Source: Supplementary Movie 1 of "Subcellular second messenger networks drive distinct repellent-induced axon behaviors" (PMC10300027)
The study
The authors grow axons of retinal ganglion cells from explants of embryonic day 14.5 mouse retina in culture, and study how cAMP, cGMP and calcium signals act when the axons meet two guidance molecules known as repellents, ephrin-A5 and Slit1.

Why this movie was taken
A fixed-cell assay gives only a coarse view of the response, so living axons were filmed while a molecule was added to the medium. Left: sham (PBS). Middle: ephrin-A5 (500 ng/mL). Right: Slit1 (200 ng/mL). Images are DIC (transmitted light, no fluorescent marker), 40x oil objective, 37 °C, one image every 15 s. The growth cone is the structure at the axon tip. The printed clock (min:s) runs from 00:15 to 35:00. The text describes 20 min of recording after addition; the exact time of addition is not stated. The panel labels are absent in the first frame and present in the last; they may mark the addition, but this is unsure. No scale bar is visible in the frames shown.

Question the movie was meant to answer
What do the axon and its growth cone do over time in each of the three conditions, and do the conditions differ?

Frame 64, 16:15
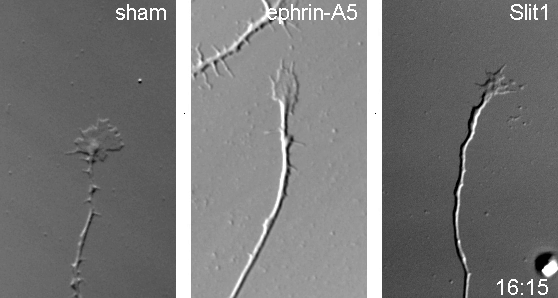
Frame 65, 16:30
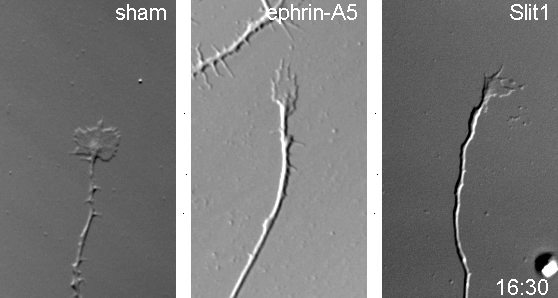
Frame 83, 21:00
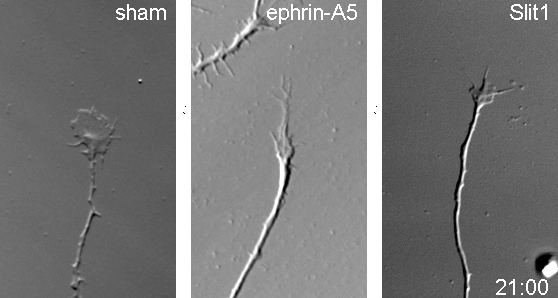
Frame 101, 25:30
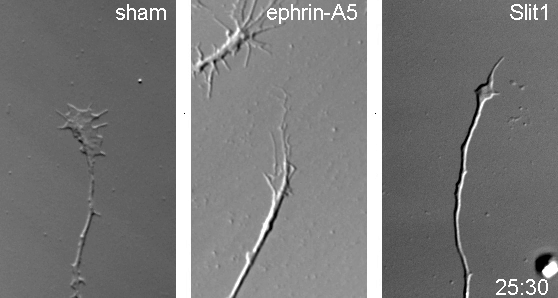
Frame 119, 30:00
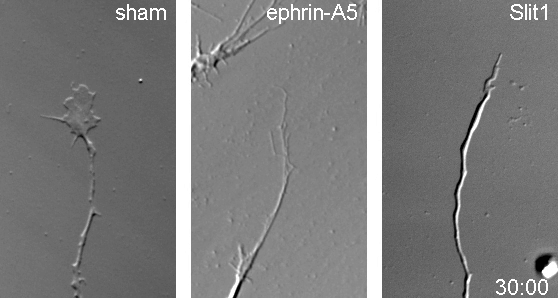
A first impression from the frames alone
The thick core seems to slide rearward as one piece, its bulges keeping pace with the withdrawing end, while shaft spurs stay put. Seen: one bulge runs toward the explant in frames 75-87 and a second in frames 91-103. On the contact sheets each bulge keeps a roughly constant distance from the withdrawing thick end, and the shaft between them thickens. The lateral spurs on the outer side of the bend keep their places and a thin strand stays on the old path. During growth (frames 1-37) the shaft swellings barely moved. Growth therefore looks like addition at the tip, whereas retraction looks like bulk translation of the core. Established: retraction can involve actomyosin-driven pulling of the microtubule array as well as disassembly. Inference: an intact microtubule and organelle core may be dragged or reeled through a stationary membrane or cortex, rather than dissolved from its end. The second bulge, kinked to one side in frame 95, could be a buckle of the bundle travelling with it.

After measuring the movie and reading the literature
One repelled axon's shaft contents slide backward together
In one mouse retinal axon withdrawing from ephrin-A5, bulges and fine texture along the visible shaft move backward together while side spurs and a thin strand stay in place, so shortening is not only loss from the tip; a neighbouring axon in the same panel moved more slowly and less evenly.

An axon that is repelled could dissolve from its tip or be pulled back as a body. The source paper tracked only length; the shaft in this movie carries natural marks that help to separate the two.

What is untested comes first. DIC shows no microtubules, no force was manipulated, there is no second movie, and the motion runs off the field. The neighbouring axon in the same panel did not pass the measurement: 1 of 8 windows, with slow and graded motion. So the uniform pattern is 1 of 2 axons.

In the main ephrin-A5 axon, shaft features are mostly horizontal lines in the kymograph before addition and become a fan of rearward diagonals from about frame 72. The two bulges are its clearest lines. In non-overlapping windows, shaft texture moves at 2.5, 3.0, 3.5 and 5.75 px/frame (4/4 windows), against 0/6 before addition, 0/6 in Slit1 and 0/6 in sham. Artificial motion added to those controls was found in 5/6 to 6/6 windows at moderate strength, but mostly missed when weak. The spur at S 193 keeps its median position before, during and after the bulges pass, though it fades, and a strand remains on the old path.

Several measurements limit the claim. The end and bulges do not match in speed in every sub-window, partly because the end is hard to track; the gap to bulge 1 is roughly constant (111-136 px), that to bulge 2 is not (60-97). The shaft is not rigid: slower proximally in frames 78-90, flat in 91-98, faster proximally in 99-106.

So for this axon, shortening only by loss at the end is excluded, and bulk rearward translation of visible contents is the best reading. Whether a core slides in a stationary sleeve, as the first reader proposed, or the shaft peels and leaves tethers, cannot be decided; the latter is slightly favoured. The kink may be a buckle, a bleb or an organelle.

In the source, Figs 6, 7 and 8, the supplements and the passages read do not report this; Fig. 7 stills agree with fixed spurs, and Fig. 6's tubulin overlay does not decide. The nearest result is bulk retraction after nocodazole, which declines with distance; synchronous rearward microtubule flow is also known, as is the trailing process after ephrin-A5. What is left as new is modest: a repellent as trigger, and one axon with little steady decay of speed along the visible shaft. The deciding test is photoconverted tubulin with a membrane label, in a longer field and more axons, with and without myosin II or dynein inhibition.

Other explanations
1) Whole shaft, membrane included, peels and slides, leaving tethers at adhesion points. For: spurs and shaft strand fade as the shaft leaves. Against: spurs keep their place beside a thick moving shaft. Not separable in DIC; about 55%; compatible with bulk translation, but against the sleeve reading.
2) Graded contraction of the shaft. For: slope -0.75/100 px in frames 78-90; graded speeds in the neighbour; thickening. Against: flat in 91-98, reversed in 99-106 in the main axon. A real component early, and possibly the main mode in the neighbour.
3) Bulges as cargo or membrane waves. For: isolated fast rearward features before addition. Against: in retraction the whole texture moves in 4/4 windows. About 7%.
4) Pure end disassembly with a static core: <5% in the main axon; not settled in the neighbour.
5) Drift, splice, display: <1%; background, spurs and other panels are static.
Buckle reading of bulge 2: cannot tell from a bleb or organelle.

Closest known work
Nearest: PMC5544698 (opened, passages): microtubules and docked mitochondria move in bulk in chick sensory and Aplysia neurons, partly from DIC; nocodazole causes bulk retraction of the distal axon, declining with distance and absent beyond 100 µm. Left as new: a repellent as trigger, mouse retinal axon, little decay over the visible shaft in one axon (the neighbour, with graded speeds, looks more like the known profile).
PMC9635824 (opened, passages): photoconverted microtubule patches move to the soma in synchrony, 0.53 µm/min; faster flow by membrane dynein retracts neurites; no repellent.
PMC3705140 (opened, passages): 'pull retraction' of NG108-15 neurites, microtubules condensed in a bulb move back, retraction fibres stay.
PMC5059439 (opened, passages): same cells and cue, trailing process measured after ephrin-A5; no shaft motion in those passages.
PMC3907036 (opened, passages): XMAP215 loss, retraction rescued by blebbistatin. PMC2217550 (opened, passages): Sema3A retraction, axon ends measured.
PMC7565476: searched inside, no match. Ahmad 2000 and Baas & Ahmad 2001 seen only as references.

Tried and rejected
Threshold end trackers are noisy; a third crashed. Correlation on averaged edge profiles was weak. The shuffled-frame null is exceeded by pre-addition noise, so coherence is not used as proof. Frame counts in a check overlap and are replaced by non-overlapping windows. The first spur test ended at frame 100, before bulge 2 passed S 193; redone to frame 139. My by-eye claim that the neighbour behaves the same was weakened by measurement. No µm conversion is claimed: the bar length is not stated.

